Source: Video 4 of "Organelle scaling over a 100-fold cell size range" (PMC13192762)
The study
The authors use the polymorphic fungus Aureobasidium pullulans, whose proliferating yeast-form cells span a roughly 100-fold range of volumes, to ask how the amounts of different organelles relate to cell size. Cells may produce one or more buds, or go through "nuclear cycles" in which they enlarge and their nuclei divide without budding.

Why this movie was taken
It follows peroxisomes in a living cell over time, to complement still images of cells of different sizes. The strain (DLY25001, EXF-150 background) expresses Pex3-GFP, a peroxisome marker (cyan), and 3xmCherry, a cytosol marker (magenta) used to measure cell volume. Cells were mounted at low density under an agarose pad at room temperature. Single panel; each frame is a maximum intensity projection of a spinning-disk confocal stack (17 slices, 0.7 µm apart), taken every 10 min from 0 to 800 min. Scale bar 5 µm. No nuclear marker is described.

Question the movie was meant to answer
How, if at all, does the peroxisome signal in a cell change over time in relation to the cell's size and its budding or nuclear cycles?

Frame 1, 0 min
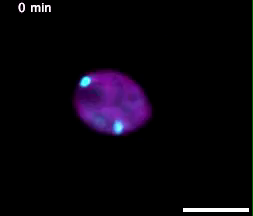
This yeast-form *Aureobasidium pullulans* cell carries a small peroxisome population at the start, in a single unbudded body about 6 by 5 µm. Pex3-GFP, which sits in the peroxisomal membrane, marks two bright puncta, both pressed against the cell cortex at separate sites. A fainter, diffuse Pex3 patch near the lower one could be a dimmer peroxisome or out-of-focus or background signal. Each bright spot may be one peroxisome or an unresolved cluster. Cytosolic 3xmCherry fills the cell but thins over rounded areas, which could be vacuoles or nuclei, since either can dilute a cytosolic marker in projection and neither is labelled.

Peroxisomes house oxidative reactions such as fatty acid β-oxidation. In other yeasts, Pex3 helps build their membranes and import membrane proteins, and peroxisomes multiply largely by growth and fission. In budding yeast, Pex3 with Inp1 tethers some at the mother's cortex (PMC7659723) while myosin V carries others along actin into the bud, so both cells inherit them.

This fungus adds a challenge: a cell can make several buds at once, or enlarge through nuclear cycles without budding. The movie asks whether peroxisome amount rises with volume, and whether it changes with those cycles. With so few puncta, changes in number and passage to a bud should be visible, although individual peroxisomes may move too far in 10 min to follow.

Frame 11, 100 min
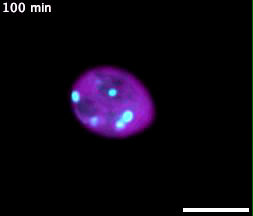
The cell is enlarging without budding while its peroxisomes become more numerous. It gains about a tenth in length and width, roughly a third in volume if depth grows alike, yet resolved Pex3-GFP puncta rise from two to three by 10 min, about six by 70 to 80 min, and about five now, including a dim one and a touching pair. That outpaces volume. Dispersing clusters alone would not explain it, because the summed Pex3 signal also rises by about 60%, although the brightest spots are clipped in the display. Fission with new membrane supply is my best guess. The touching pair could be a dividing peroxisome or two that overlap in projection, so the drop to five need not mean loss.

The peroxisomes also change position between frames, so neither starting spot looks firmly anchored. Some now appear central, though projection could place peroxisomes from the upper or lower cortex there. Without a nuclear marker, a link to nuclear division stays open.

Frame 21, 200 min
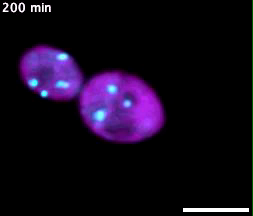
The cell has made one bud and delivered peroxisomes to it early. A bright Pex3 cluster sits at the mother's cortex beside the bud site as the bud emerges at about 130 min. By 140 min a similar cluster is already at the tip of a bud only about 2 µm long, probably the same one, although 10 min sampling leaves its path unproven. This fits myosin V transport along actin, as in budding yeast. In other cells of this fungus peroxisomes enter buds 5 to 60 min after emergence (PMC13131616), so this delivery is among the earlier ones.

At 170 min peroxisomes lie on both sides of the neck, and by 180 min two sit just inside the mother there while the bud-tip cluster disperses. That would fit actin polarity redirecting toward the neck: in this fungus the formin moves from bud tips to the neck late in the cycle (PMC12247967). The cytosol now looks pinched off there, about when cytokinesis usually occurs, but separation isn't proven.

After emergence, growth went almost entirely into the bud, now roughly 40% of the mother's volume. It holds about four of seven resolved puncta and over half of the summed Pex3 signal, a generous share, while the total number barely exceeds the pre-budding count of about six. The enlargement I described earlier now looks like pre-budding growth rather than a budless nuclear cycle.

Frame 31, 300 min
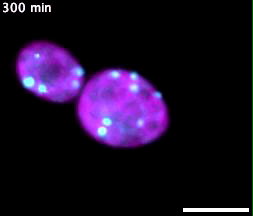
Both cells are growing without making a new bud, and the mother is rebuilding a peroxisome population after giving much of it away. Mother and daughter each gain about 6 to 8% in length and 11 to 13% in width, roughly a third in volume if depth follows width. The mother's resolved Pex3 puncta go from three to about seven, while the daughter fluctuates between roughly four and six and now has five. This resembles the mother's rise before its first bud. Its count swings, with only about four or five puncta at 280 min, so the late jump probably includes clusters separating. But her summed Pex3 signal roughly doubles, outpacing volume, so new peroxisomal membrane is probably being made too.

At 220 min the daughter shows a Pex3 arc along its cortex, replaced by separate puncta at 230 min. That fits an elongated peroxisome dividing, though a row of peroxisomes, or one moving during the stack, could look similar.

At 280 min a Pex3 streak briefly spans the neck. In other cells of this fungus cytokinesis follows bud emergence by about 70 min (PMC13131616), so 150 min after emergence an overlap in projection is more likely than a peroxisome crossing, but separation remains unproven.

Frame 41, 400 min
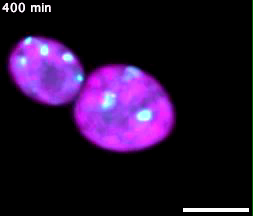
Both cells keep enlarging without budding, but their resolved peroxisome counts do not rise steadily with size. Mother and daughter each gain about 8 to 14% in length and width, roughly 40% in volume if depth follows. The mother is now nearly twice the volume at which it first budded, so a budless nuclear cycle is possible, though unproven without a nuclear marker.

The mother's Pex3 puncta fluctuate around six to eight, reach about nine at 390 min, then give way within 10 min to two large bright bodies and a dim cortical patch at 400 min. Such a rapid drop, with large, bright signals left, is better explained by peroxisomes gathering or overlapping in projection than by loss, although selective degradation (pexophagy) can't be excluded. No bud is visible to account for the gathering. The daughter swings between about three and six puncta and ends at five, unchanged. Summed Pex3 signal tracks peroxisome amount better than counts: up to 390 min the mother's rises by about half, slightly ahead of volume, before the clustered bodies partly saturate the display.

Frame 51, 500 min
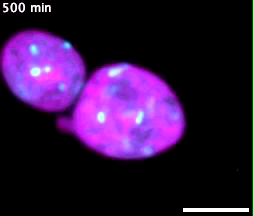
The mother has begun a second bud, so its long enlargement was at least followed by budding, although a nuclear division beforehand cannot be excluded. The bud is absent at 490 min and is a stub about 1 µm long by 500 min, next to the junction with the daughter. By then the mother has well over twice its volume at first budding, if depth follows.

The new bud shows no clear Pex3 punctum yet, so bud outgrowth starts without a resolved peroxisome inside. At 460 to 470 min a chain of Pex3 puncta lies near the future bud site, but by 480 min it is no longer there. This is weaker evidence of early gathering for delivery than at the first bud.

The mother's three Pex3 bodies give way to about seven puncta by 410 min and nine by 430 min, which supports clustering or overlap over pexophagy at 400 min. Counts then fall again, and her summed Pex3 signal stops rising although her volume grows by almost a third. The daughter gains about half or more in volume, briefly reaches about seven puncta, ends near five and remains unbudded.

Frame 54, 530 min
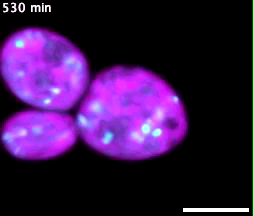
The mother is now putting nearly all visible growth into her second bud and sending peroxisomes in soon after outgrowth starts. The bud lengthens by about 1.5 µm every 10 min, reaching roughly 5.7 by 3.8 µm, about a fifth of the mother's volume if depth follows width, while she does not enlarge. A Pex3 punctum is in the bud by 510 min, when an elongated Pex3 signal lies in the mother just behind the neck. This strengthens the case for directed delivery, probably by myosin V on actin, though no crossing is resolved.

By 530 min the bud holds about three or four mostly dim puncta, one at its tip, while the mother keeps about eight. Delivery therefore does not deplete her count, as it did at the first bud. New peroxisomes or dispersing clusters could both explain this.

Pex3 streaks in bud and daughter at 520 min could be elongated peroxisomes or ones moving during acquisition. The daughter remains unbudded.

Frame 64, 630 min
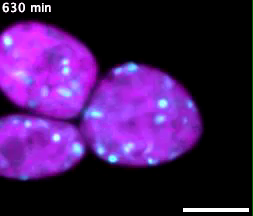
The mother's growth is returning to her own body as growth of her second bud slows. The bud widens mostly by 550 min, then only gradually, and now exceeds 6.4 µm in length, its far end outside the field. The mother stays nearly constant until about 580 min, then gains about 7 to 9% in length and width by 630 min, roughly a quarter in volume if depth follows. This switch fits growth polarity being released after bud outgrowth. The junction looks dark, but cytoplasmic separation remains unproven.

The mother's resolved Pex3 puncta fall to about four or five at 550 min, then reach a dozen or more now, her highest count, many at the cortex. Dispersing clusters and new peroxisomes probably both contribute. The bud's puncta brighten and number at least six. Its elongated Pex3 structure at 610 to 620 min gives way to separate puncta, suggesting fission, though peroxisome movement could explain this too.

Round cytosol-poor bodies in the bud could be vacuoles or nuclei. The daughter enlarges throughout, by about half, still without a visible bud, and carries about eight puncta.

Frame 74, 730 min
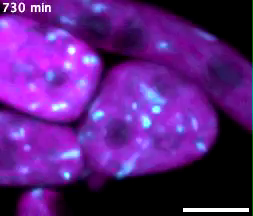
The mother has apparently started a third bud after another phase of enlarging her own body. A stub about 1 µm long projects beside her junction with the second bud at 730 min, preceded by a slight corner there at 720 min; none is visible at 710 min. She gains about 12 to 16% in length and width, roughly 45% in volume if depth follows, fairly steadily. Her resolved Pex3 puncta fluctuate between about 9 and 16 without a clear trend, so number does not keep pace with volume, but her summed Pex3 signal rises by roughly 40%, much as volume does. More signal without clearly more puncta fits peroxisomes enlarging or crowding together.

Elongated Pex3 signals now lie inside her, one reaching the cortex near the stub. They could be peroxisomes lengthening before fission, aligned groups, or peroxisomes moving during acquisition. Delivery is not shown: the stub has no clear punctum.

Other cells are crowding in. A rounded cell edges into view beyond the second bud from 640 min, and a long cell with large dark bodies, vacuoles or nuclei, enters past the daughter from 690 min. The long cell's tip advances about 6 µm between 700 and 710 min, four times the second bud's fastest rate, so sliding may add to growth. The origins of both are unseen. The long cell's Pex3 puncta appear sparse for its size.

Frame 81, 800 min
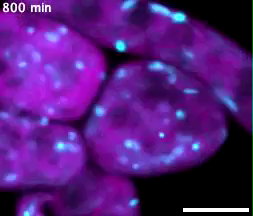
The mother sends peroxisomes into her third bud almost as soon as it emerges, showing the delivery left unproven at 730 min. At 740 min the bud is about 2.5 µm long with one bright Pex3 punctum at its tip. By 750 min about six are in view there, and more gather on her side of the neck. Early arrival away from the neck, seen at each bud, fits myosin V transport on polarized actin.

From about 760 min a second, dimmer lobe swells beside this bud, in the pocket next to the second bud, with two faint Pex3 puncta at 770 min. It could be another bud of the mother, which would be multi-budding, or an outgrowth of the second bud; its base is hidden by overlap.

The mother's own growth nearly pauses, with at most 5% added length by 800 min. Her resolved puncta dip to about seven to ten at 750 to 760 min, then rebound to about 14, as after her second bud. Recovery this fast probably includes clusters dispersing as well as fission. Large cytosol-poor areas, vacuoles or nuclei, now occupy much of her, with peroxisomes in the surrounding cytoplasm.

Over the whole movie, her volume rises roughly sixfold and puncta from two to about 14. Peroxisome number therefore broadly follows size, with budding-linked swings superimposed. Her summed Pex3 signal rises less, about two- to threefold, though overlap and display clipping hide some of it. Any link to nuclear cycles remains untested.

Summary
Peroxisomes in this yeast-form cell multiply as it grows and are shared with each bud. The cell starts unbudded with two Pex3-GFP puncta and has about six by 70 to 80 min. Its first bud emerges near 130 min, and a Pex3 cluster is at the bud tip by 140 min. At 200 min the daughter holds about four puncta and over half of the Pex3 signal, the mother three puncta.

The mother then enlarges for almost 300 min while her count fluctuates, partly as puncta cluster and disperse. A second bud appears by 500 min and contains a punctum by 510 min. She resumes growth, reaches a dozen or more puncta at 630 min, and starts a third bud by 730 min, with Pex3 at its tip by 740 min. Another lobe of uncertain origin swells beside it from 760 min.

Growth thus alternates between mother and bud. Early delivery fits myosin V transport on actin, known from budding yeast; in this fungus peroxisomes also shuttle both ways between mother and bud (PMC13131616). Number probably recovers through growth and fission plus cluster dispersal, but no fission was directly resolved.

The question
The movie answers this partly. Peroxisome content broadly rises with size: from 0 to 800 min the mother grows about sixfold, if depth follows width, while resolved puncta rise from two to about 14. The relation is loose. The mother's summed Pex3 signal doubles before the first bud while volume gains about half, falls below its starting level by 160 to 220 min, nearly triples by 390 min, then lags volume and ends about two to three times its start. Amount per volume therefore peaks just before the first bud and appears to decline later, although projection overlap, display clipping and late dimming exaggerate that decline. Budding redistributes peroxisomes (140 to 200, 510 to 530 and 740 to 750 min); recovery or continued accumulation follows. The authors' caption says this cell switches between budding and nuclear cycles. The budless growth from 200 to 490 min is the likeliest nuclear cycle, and Pex3 signal rises for most of it, but no nuclear marker shows when nuclei divide.

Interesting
First, the mother's second and third buds emerge beside earlier junctions although much of her surface is free. She may reuse a persistent polarity landmark. Asymmetric bud positions are common in this fungus (PMC12247967). The pattern is clear, but this is one cell. Labelling active Cdc42, septins and bud scars in many cells would test it.

Second, the daughter grows to at least twice her mother's first-budding volume without a visible bud. She might be in a budless nuclear cycle, or her size threshold for budding might differ. Confidence is low to moderate, because part of her leaves the field. A histone marker and a wider field would distinguish these.

Third, by 800 min the mother has large cytosol-poor areas and several elongated Pex3 structures, while the daughter's cytosol is brighter, the reverse of their order at 480 min. Vacuoles may be expanding in the older cell, or nuclei accumulating, and either would make total volume a poor measure of the cytoplasm available to peroxisomes. The contrast is clear, but its cause is uncertain: in the paper's companion movies cytosol-poor areas do not consistently match labelled vacuoles, and the cytosol marker can also thin over nuclei. Vacuole and nuclear markers would test this, and faster imaging with a peroxisomal matrix marker would separate elongation from aligned or moving peroxisomes.

